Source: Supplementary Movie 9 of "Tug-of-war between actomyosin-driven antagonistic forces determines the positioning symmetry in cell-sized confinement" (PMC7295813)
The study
The authors enclose cytoplasmic extract from Xenopus laevis eggs (metaphase, actin-intact) in water-in-oil droplets, as a simplified model of a cell. They study how actin and myosin behave in this confined space and what sets the position of a nucleus-like clump of organelles (the "cluster"). Nocodazole is added to remove microtubules. Droplets are squeezed between two PDMS-coated glass surfaces, with a height-to-diameter ratio of 0.3 to 0.6.

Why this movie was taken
It shows a droplet from the side as well as from above. The side view (right) was reconstructed from confocal z-stacks; the left panel appears to be the view from above, apparently of the same droplet. The false colour most likely shows TMR-LifeAct, which labels actin filaments (dark blue/purple low, yellow/white high); the marker is not stated for this movie. No added treatment is mentioned; the usual boundary is an egg phosphatidylcholine monolayer. Clock in min:s, 0:00 to 4:54, about 6 s per frame. Scale bars 50 µm, different magnification in each panel.

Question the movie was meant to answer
How is the signal distributed across the width and height of the flattened droplet, and does this change over time?

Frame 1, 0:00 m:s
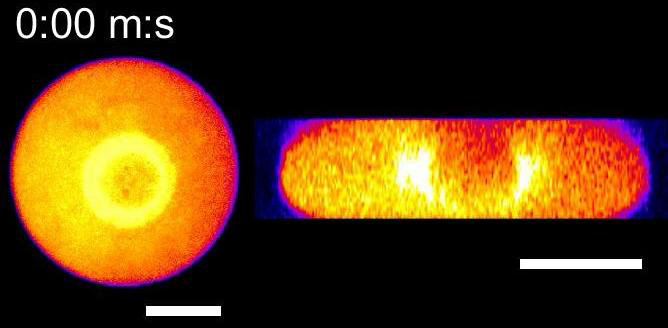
The system is a cell-sized compartment of metaphase frog egg cytoplasm with no plasma membrane, nucleus or cell cortex of its own: a lipid monolayer bounds the extract, nocodazole has removed the microtubules, and actin and myosin are left to do the mechanical work. In such extracts, actin assembles into a network that myosin II contracts; as the network is drawn inward it can sweep organelles into a cluster, while disassembly returns subunits for new filaments. The experiment asks how that network is arranged through the droplet's height, and whether its forces hold the cluster at the centre or push it aside.

Here the cluster has already formed and sits about 6 µm from the middle of a droplet 152 µm wide and about 41 µm high. Assuming the signal is LifeAct, actin is densest in a shell around it, as around the organelle aggregate of similar droplets (PMC7173961): from above a ring about 64 µm across outside and 29 µm inside, and from the side two bright flanks around a dimmer core. The flanks curve together beneath the core, whereas its upper part stays dim, so the shell looks cup-like. The open cytoplasm also dims toward the top, so light loss with depth probably exaggerates this. Actin also fills the surrounding cytoplasm, somewhat more strongly on one side, with no dense layer at the boundary. Whether this network is flowing cannot be judged from one frame.

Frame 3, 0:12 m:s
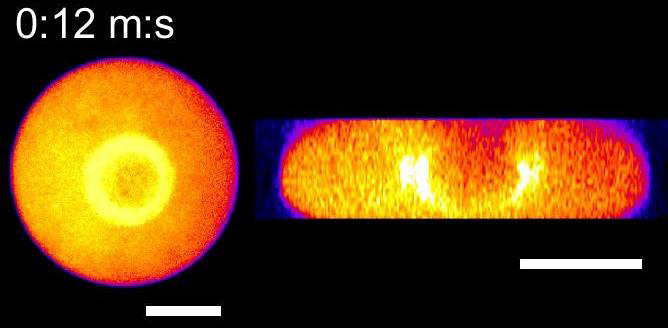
The actin shell around the cluster has drawn slightly tighter while the cluster itself keeps its near-central position. From above, the ring's outer edge has moved in by only a micrometre or two, and from the side the densest actin on each flank is thinner. This is what myosin II contraction of a network against the organelles would produce, although filament disassembly at the shell's outer face would thin it too. The change appears only at 0:12, and overall signal is a little lower, so one step cannot separate these.

The flanks have also gained structure: a narrow gap now divides one into inner and outer bands, and the other forks outward near mid-height. The shell may therefore consist of successive actin layers, with a newer one closing on an older one, as in the inward contractile waves known from egg extracts. Actin still curves beneath the cluster, and its upper part remains dim, so the cup-like asymmetry through the height persists.

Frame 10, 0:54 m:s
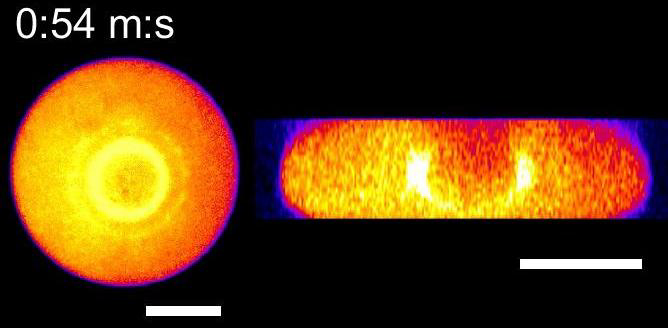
A new actin layer is sweeping in from the outer cytoplasm toward the shell, while the shell's own bands merge. By 0:30 it is a broad, faint band about 25 µm outside the shell; by 0:42 it lies about 16 µm out, and by 0:54 it has sharpened into a second ring about 9 µm out, across a dimmer gap. It therefore travels inward, at roughly 40-50 µm/min over the last step, and gains contrast as it converges. While far out, the band is centred closer to the droplet's middle than to the off-centre cluster, and it shifts toward the cluster as it closes. That fits a start guided by the boundary: in similar droplets, polymerization beneath the membrane followed by myosin accumulation is thought to launch such waves (PMC13639344). Contraction probably drives the inward movement, although a moving zone of assembly is not excluded.

The separate bands seen in the flanks at 0:12 merged within about 12 s, then condensed by 0:54 into one narrow band per flank. From above, the shell's outer edge moved in by roughly 3 µm while its inner edge barely shifted, so network is probably piling up against the organelles, with disassembly also thinning it. The cluster holds its place, and the cup-like profile through the height persists.

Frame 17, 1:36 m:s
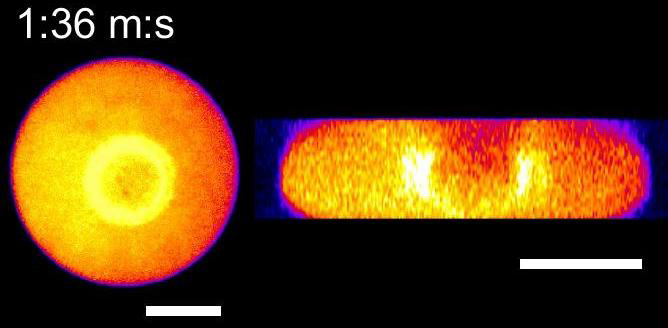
The second actin layer closes onto the shell, probably hauled in by myosin, and completes a cycle of layer addition around the cluster. The ring moves from about 9 µm outside the shell at 0:54 to about 6 µm at 1:00, nearly touches it by 1:12, and has largely fused with it by 1:24. It slows as it nears the cluster, from roughly 20 to 10 µm/min, continuing the deceleration from its faster passage farther out. In similar droplets, network flow falls with distance from the contraction centre and approaches zero at the aggregate's surface (PMC7173961), so a connected network contracting evenly would slow in just this way. Without trackable marks inside the ring, a moving zone of assembly still cannot be excluded.

The addition thickens the shell from outside: its outer edge returns to about 63 µm across, from 57 µm before the merger, while its inner edge hardly moves. Through the height, the flanks widen, and one keeps a fainter outer band beside the dense inner one, so the incoming layer is a wall spanning much of the shell's height. Disassembly probably thins the shell between arrivals. The layer closes nearly evenly on all sides, and the cluster keeps its position.

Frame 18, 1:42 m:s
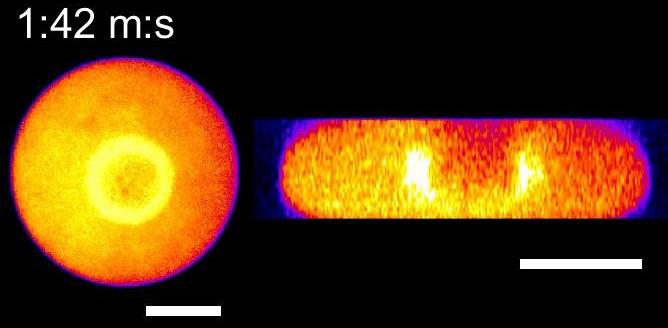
The newly added actin layer is now being drawn into the shell, most likely because myosin keeps contracting the network after the layer has joined it. From above, the shell's outer edge moves in by about 1 µm while its inner edge stays almost still. From the side, the flank that kept a fainter outer band at 1:36 loses much of that separation, and the opposite flank narrows while staying very dense. Inward packing explains that combination better than disassembly alone, although filaments turning over at the outer face could contribute.

The outer edge now advances at about 6 µm/min, slower than the layer's approach, so this may simply be the tail of the same inward movement rather than a separate process. A single image step, about 10 s, makes that tentative. No distinct third ring has yet gathered outside, so the next cycle is not evident. The cluster holds its position, and the actin remains cup-like through the height.

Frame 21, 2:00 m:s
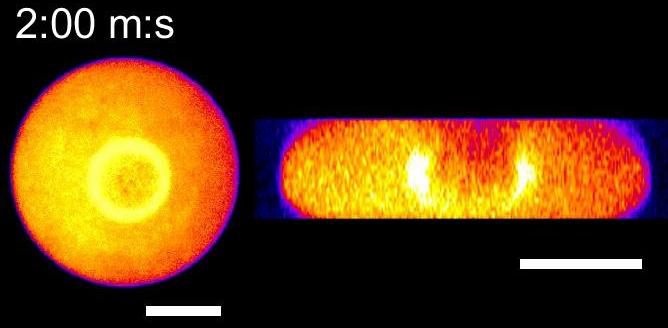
A third actin layer is already on its way in while the shell finishes tightening around the cluster. By 2:00 actin brightens in a faint, broad band around most of the shell, about 15-20 µm beyond it, nearer on the actin-poorer side and farther on the richer side. Like the previous layer at 0:42, this band is centred closer to the droplet's middle than to the cluster. The layer's starting shape therefore probably follows the boundary, and it reaches a given distance first on the side where the cluster lies closer to the edge. It is still too diffuse to look like a ring.

The shell's outer edge meanwhile draws in by about another micrometre per side over 18 s, to about 58 µm across, while the inner edge holds. This is several times slower than the incoming layer's approach; flow falling toward zero at the organelle surface, resistance to compression, and filament turnover at the outer face could all contribute. From the side, the flank that had a ragged outer band becomes one slim, inward-curving band, and the opposite flank smooths into a single dense wall. Both curve toward the underside, so the cup-like profile survives the cycle, and the cluster has not moved.

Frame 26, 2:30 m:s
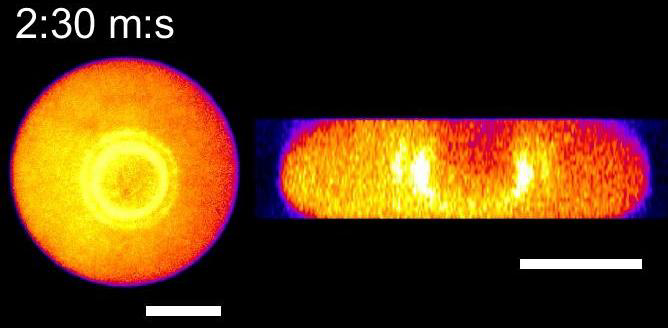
The third actin layer sharpens into a ring as it converges on the shell, beginning another cycle of addition. The broad band of 2:00 condenses by 2:12 into a faint, broken ring about 11 µm outside the shell. By 2:24 this is sharper and nearly complete at about 6-7 µm, and by 2:30 it lies about 4 µm out. It slows as it closes, from roughly 50 µm/min between 2:00 and 2:12 to about 30 and then 15 µm/min, the same pattern as the previous layer. The ring's centre also moves from near the droplet's middle onto the cluster, as if the network is drawn to the shell as a connected body.

The second layer passed the same distances about 80-90 s earlier, which sets the cycle time. That interval may be the time assembly needs to rebuild a connected network that myosin can contract again. From the side, the new layer rises as an outer band beside each flank, stronger on the actin-rich side, so it is again a wall with real height. The shell itself barely changes, and the cluster keeps its position: the uneven actin supply has not visibly displaced it.

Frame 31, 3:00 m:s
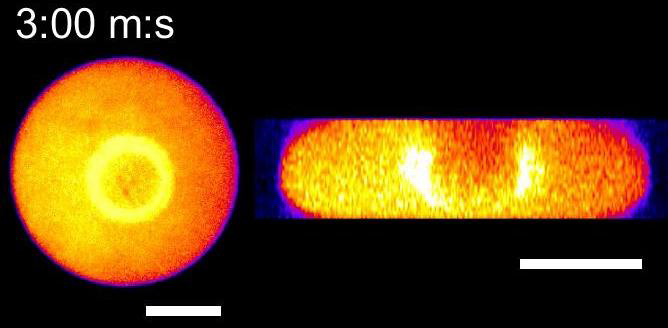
Myosin has probably pulled the third actin layer onto the shell, completing another round of addition around the cluster. The ring about 4 µm outside the shell at 2:30 nearly touches it by 2:42, has largely fused by 2:54, and by 3:00 leaves one thick ring about 61 µm across. This final approach averages only about 6-7 µm/min, continuing the slowing seen farther out. A flow that fades toward the organelle surface would do this, and resistance of the densifying network to compression could add to it.

The shell's inner edge barely moves, so the organelles still appear to limit contraction. From the side, the outer band joins the actin-rich flank into one broad wall, while the opposite flank keeps a faint outer shoulder until 2:54. Both flanks look brighter and taller at 3:00, but the whole side view brightens, even far from the shell, while the view from above does not; this is an imaging change rather than new actin. The cup-like profile persists, the cluster stays in place, and no fourth ring has formed.

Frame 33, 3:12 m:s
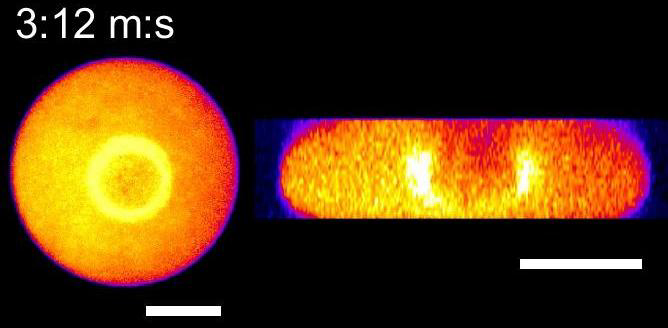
The shell has entered its slow post-merger tightening again, with myosin probably drawing the third layer into the actin already packed around the organelles. From above, the shell's outer edge moves in by about 0.5 µm per side, to roughly 60 µm across, while the inner edge holds. Similar tightening followed the earlier mergers at a similar width, which supports a repeating sequence of arrival, closing, fusing and packing.

From the side, the broad wall on the actin-rich flank appears to lose its outer bulge and the opposite flank to slim, but the whole side view has dropped back to its usual brightness after the transient at 3:00, so this apparent narrowing and the lower flank tops cannot be read as loss of actin. The view from above, whose brightness is steady, is the safer evidence for tightening. The cup-like profile persists, no fourth ring has gathered, and the cluster keeps its position.

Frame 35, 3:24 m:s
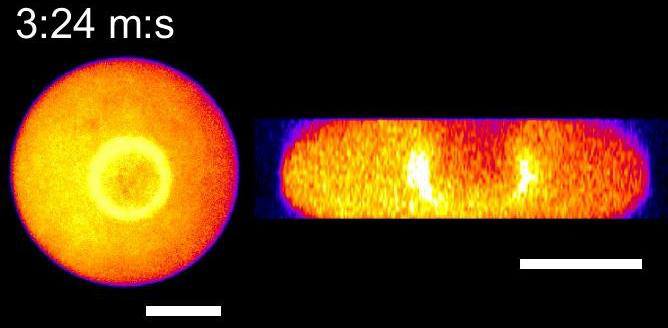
The shell keeps packing around the organelles, at the slow pace that followed the second layer's absorption. By 3:24 its outer edge has drawn in by roughly another 0.5-1 µm per side, to about 58 µm across, while the inner edge stays put.

The side view, now at a steady brightness, gives firmer support: the flank on the actin-rich side becomes a slimmer, continuous band that bends inward beneath the cluster, and the opposite flank thins into a similar curve. Myosin is probably pressing the last layer into a shell that follows the cluster's rounded lower surface, with disassembly trimming its outside. The upper part remains dim, so the cup-like profile persists.

Outside, actin is patchy with no closed ring; any brightening farther out is too weak to separate from the background. At the earlier 80-90 s spacing, a broad incoming band is due about now and a sharp ring around 3:35-3:45, so its absence does not yet break the rhythm. The cluster has not moved.

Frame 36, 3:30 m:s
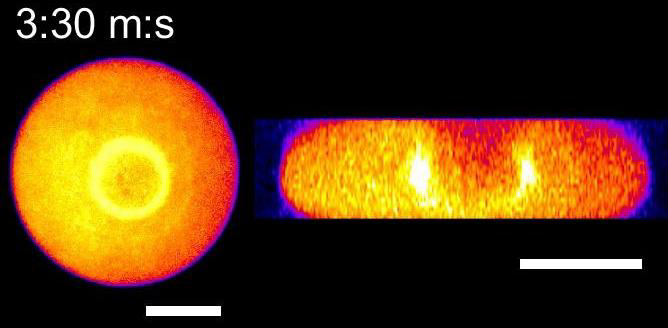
A fourth actin layer is now moving in while the shell continues to pack around the organelles. From above, the shell's outer edge draws in by about another 0.5-1 µm per side, to about 57 µm across, and its inner edge again holds. Beyond it, the cytoplasm now shows a faint band roughly 12 µm out on the actin-poorer side, where it is clearest as an arc, and up to about 20 µm out elsewhere, including the patchy actin on the richer side. It can be followed around most of the shell, though unevenly. The second layer lay at a similar distance between 0:42 and 0:54 and the third between 2:00 and 2:12, so this arrival fits the 80-90 s rhythm.

The band probably marks network that has been rebuilt by assembly and is being contracted inward, lying closer on the side where the cluster sits nearer the boundary. From the side, both flanks remain dense and still curve inward at their lower ends, but no separate outer wall has clearly formed. The cluster keeps its position.

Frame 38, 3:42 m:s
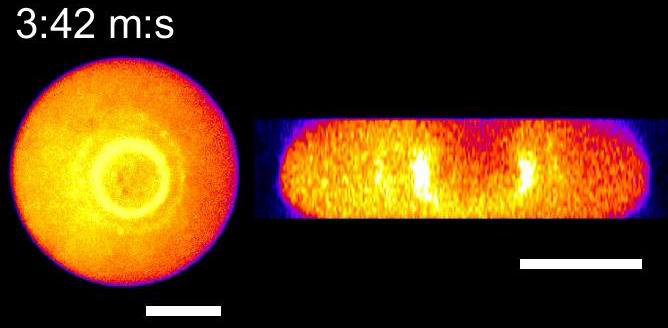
The fourth actin layer condenses into a ring and closes on the shell. By 3:42 it is a thin, beaded ring mostly about 7-9 µm outside the shell but farther out along one stretch. Its mean radius has shrunk by about 5 µm since 3:30, or 25-30 µm/min, similar to the earlier layers at this distance. The second ring stood at a similar distance at 0:54 and the third between 2:12 and 2:24, so the rhythm of roughly 80-90 s holds. Probably assembly rebuilds a connected network over that time, until it can be contracted inward again. The beading and uneven distance suggest that the layer does not gather or move equally everywhere.

From the side, a separate outer band now rises near mid-height on the actin-rich side, about 17 µm from the flank's core, with a weaker counterpart about 10 µm out opposite. Both lie clear of the flanks, so this layer too has height. The shell barely changes, and the cluster keeps its position despite the lopsided actin.

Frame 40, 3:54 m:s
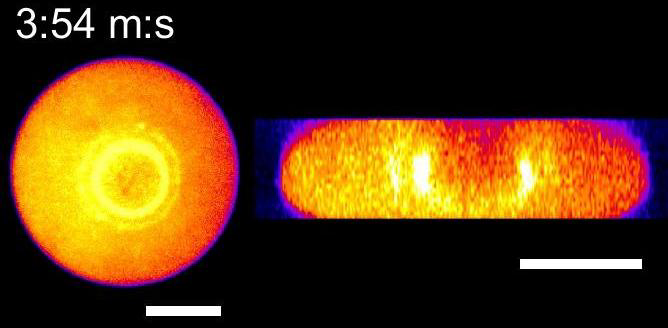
Myosin is probably now drawing the fourth actin layer inward, and the stretch that lagged farthest out is catching up. From above, the ring closes to about 6 µm from the shell and becomes more continuous and concentric. It moves in by only 3-4 µm on the actin-poor side, but by roughly 10 µm along the distant stretch. Faster inflow farther from the centre is expected if the network contracts as a connected body, as known from other egg extracts. A bright bead near that stretch appears to shift inward by about 7 µm, which favours transport of material over a travelling zone of assembly, though one step cannot prove it is the same bead. The 3:42 and 3:48 images look identical, so rates within the 12 s are unresolved.

From the side, the outer band on the actin-rich side moves from about 17 to 11 µm from the flank's core and becomes taller, while its counterpart stays faint. The shell and the cluster's near-central position are essentially unchanged.

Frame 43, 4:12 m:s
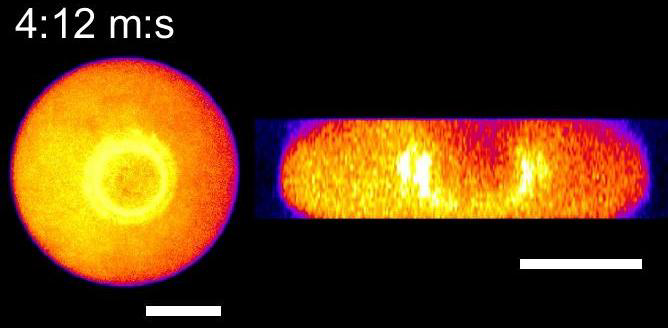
Myosin is probably hauling the fourth actin layer onto the shell, nearly completing another cycle. From above, the gap outside the shell fills in until the two rings form one thick, slightly knobbly ring. From the side, the new layer on the actin-rich flank moves from about 12 to 8 µm from the shell's core and becomes much denser. That is roughly 12 µm/min, slower than the layer's approach before 3:54, so it too decelerates as it nears the organelles.

The opposite flank also gains a clear outer shoulder, so the layer is arriving on both sides of the cluster. It is clearest at mid-to-upper height, and the cup-like profile persists.

The bead moves another 3-4 µm inward and stays as a knob on the ring's outer edge, strengthening the case for transported network over a travelling assembly zone. Its near-merger comes about 80-90 s after the third layer's, so the rhythm holds, and the cluster keeps its position.

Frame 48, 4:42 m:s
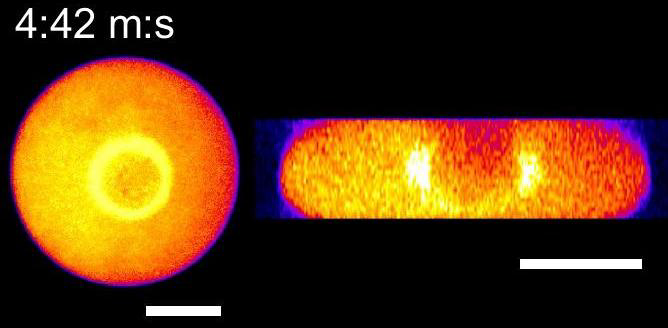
The shell has absorbed the fourth actin layer and is packing it against the organelles, completing the third full round of arrival, closing, fusing and compaction seen from start to finish. From above, the double ring becomes one band by 4:24, though its outer face is still bumpy where the late stretch and the bead arrived. Those bumps shrink through 4:30 and are gone by 4:42, probably pulled into the shell or disassembled. The outer edge draws in steadily by about 2-3 µm per side, to roughly 59 µm across by 4:42, while the inner edge holds.

From the side, the two walls on the actin-rich flank fuse by 4:24 and then slim, and the opposite flank loses its outer shoulder by 4:30. A thin actin band still links them beneath the cluster, so the cup-like profile persists.

The shell comes back to about 60-61 µm across soon after each merger, so disassembly probably removes roughly as much actin as each layer delivers, unless tighter packing hides a gain. No fifth ring has gathered; the rhythm predicts a first broad band only at about 4:50-4:55. The cluster keeps its position.

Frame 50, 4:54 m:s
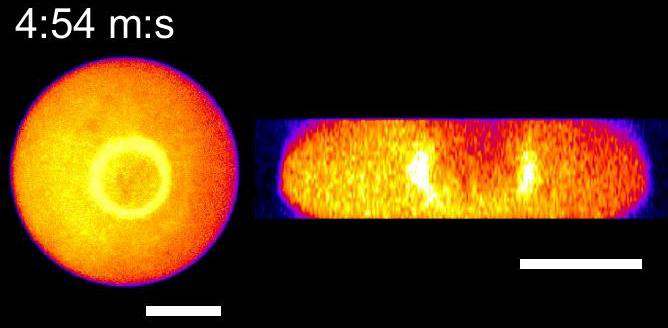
A fifth actin layer is starting inward just as the shell finishes packing the fourth. At 4:54 a faint, broad band surrounds most of the shell, about 12 µm outside it on the actin-poorer side and up to about 25 µm on the far side. Its outline is again centred on the droplet rather than on the off-centre cluster, as in the earlier layers when far out. It comes about 80-90 s after the fourth layer was seen at 3:30, so the rhythm holds for another cycle. The movie ends before it can be seen to sharpen or close.

From above, the shell's outer edge draws in by less than 1 µm per side, to about 58 µm across, while the inner edge holds. From the side, the flank on the actin-poorer side slims slightly, and the opposite one stretches into a tail that bends inward beneath the cluster, while disassembly probably trims the outside. The actin band beneath the cluster is less distinct, so the cup's floor is less certain than its walls. Over the recording, successive layers arrived as walls with real height, the upper part above the cluster stayed dim, and the organelles in the cluster moved by no more than about 1 µm.

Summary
In this egg extract, enclosed by lipid and freed of microtubules, actin assembles through the cytoplasm, myosin probably contracts it inward, and disassembly probably recycles it. Assuming the signal is LifeAct, actin forms a dense shell, 57-64 µm across outside and about 30 µm inside, around an organelle cluster that sits about 6 µm from the droplet's middle at 0:00. The shell grows by repeated layer addition. Each layer first appears as a faint, broad band 15-25 µm outside the shell (0:30-0:42, 2:00, 3:30, 4:54), sharpens into a ring as it moves in, and fuses with the shell (by 1:24, 2:54, and 4:12-4:24). The cycle takes roughly 80-90 s. Every layer slows continuously, from about 50 µm/min far out to 6-10 µm/min at the shell, whose outer edge then creeps inward while its inner edge barely moves. A bead apparently carried inward with the fourth layer supports transport of network. A fifth layer is on its way in at 4:54. The organelles move by no more than about 1 µm.

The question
The movie answers this clearly for overall distribution and change, but only partly for the upper region. Across the width, actin is densest in the shell flanks, weaker inside the cluster and moderate outside, richer on one side, with no dense layer at the boundary (0:00, 4:54). Through the height of about 41 µm, the flanks are strongest around mid-height and curve inward below, while the region above the cluster stays dim. This cup-like pattern persists, but travelling layers repeatedly modify it: the outer wall at 3:42 has gone by 4:42. The open cytoplasm also dims toward the top, so light loss with depth and through organelles explains at least part of the dim top. The brief brightening of the side view at 3:00 is absent from above and is an imaging change. The marker is inferred, and myosin is not tested in this movie.

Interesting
Contraction is periodic, and the layers seem to start from the droplet's edge. While far out, each band is centred closer to the droplet's middle than to the off-centre cluster; it shifts toward the cluster as it closes. Work on similar droplets places wave origin at the boundary, through polymerization beneath the membrane followed by myosin accumulation (PMC13639344), but no dense layer is resolved there in this movie. The rhythm is well supported by three full cycles and the start of another. In this study's other droplets, inhibiting Arp2/3 lengthens the period and activating myosin speeds contraction, which supports assembly and myosin as the controls.

The slowing needs no special resistance at the shell: in similar droplets, network flow falls with distance and approaches zero at the aggregate (PMC7173961). The shell returns to about 60-61 µm soon after each merger, so disassembly may balance delivery, or compaction may hide gain. Stabilizing filaments with phalloidin stops the waves in another of the study's droplets, so turnover matters; photobleaching shell actin here would measure it.

The cluster holds its place although it is off-centre, actin is richer on one side and the fourth ring arrives unevenly. Friction between inflowing network and cytoplasm can act as a centring spring, and magnetically displaced aggregates return (PMC7173961); incoming waves may also reset bridges that would pull the cluster to the boundary (PMC13639344). No such bridge is evident here. The side-to-side difference stays constant through several cycles of replacement, so it may be uneven illumination; a uniform dye would tell.

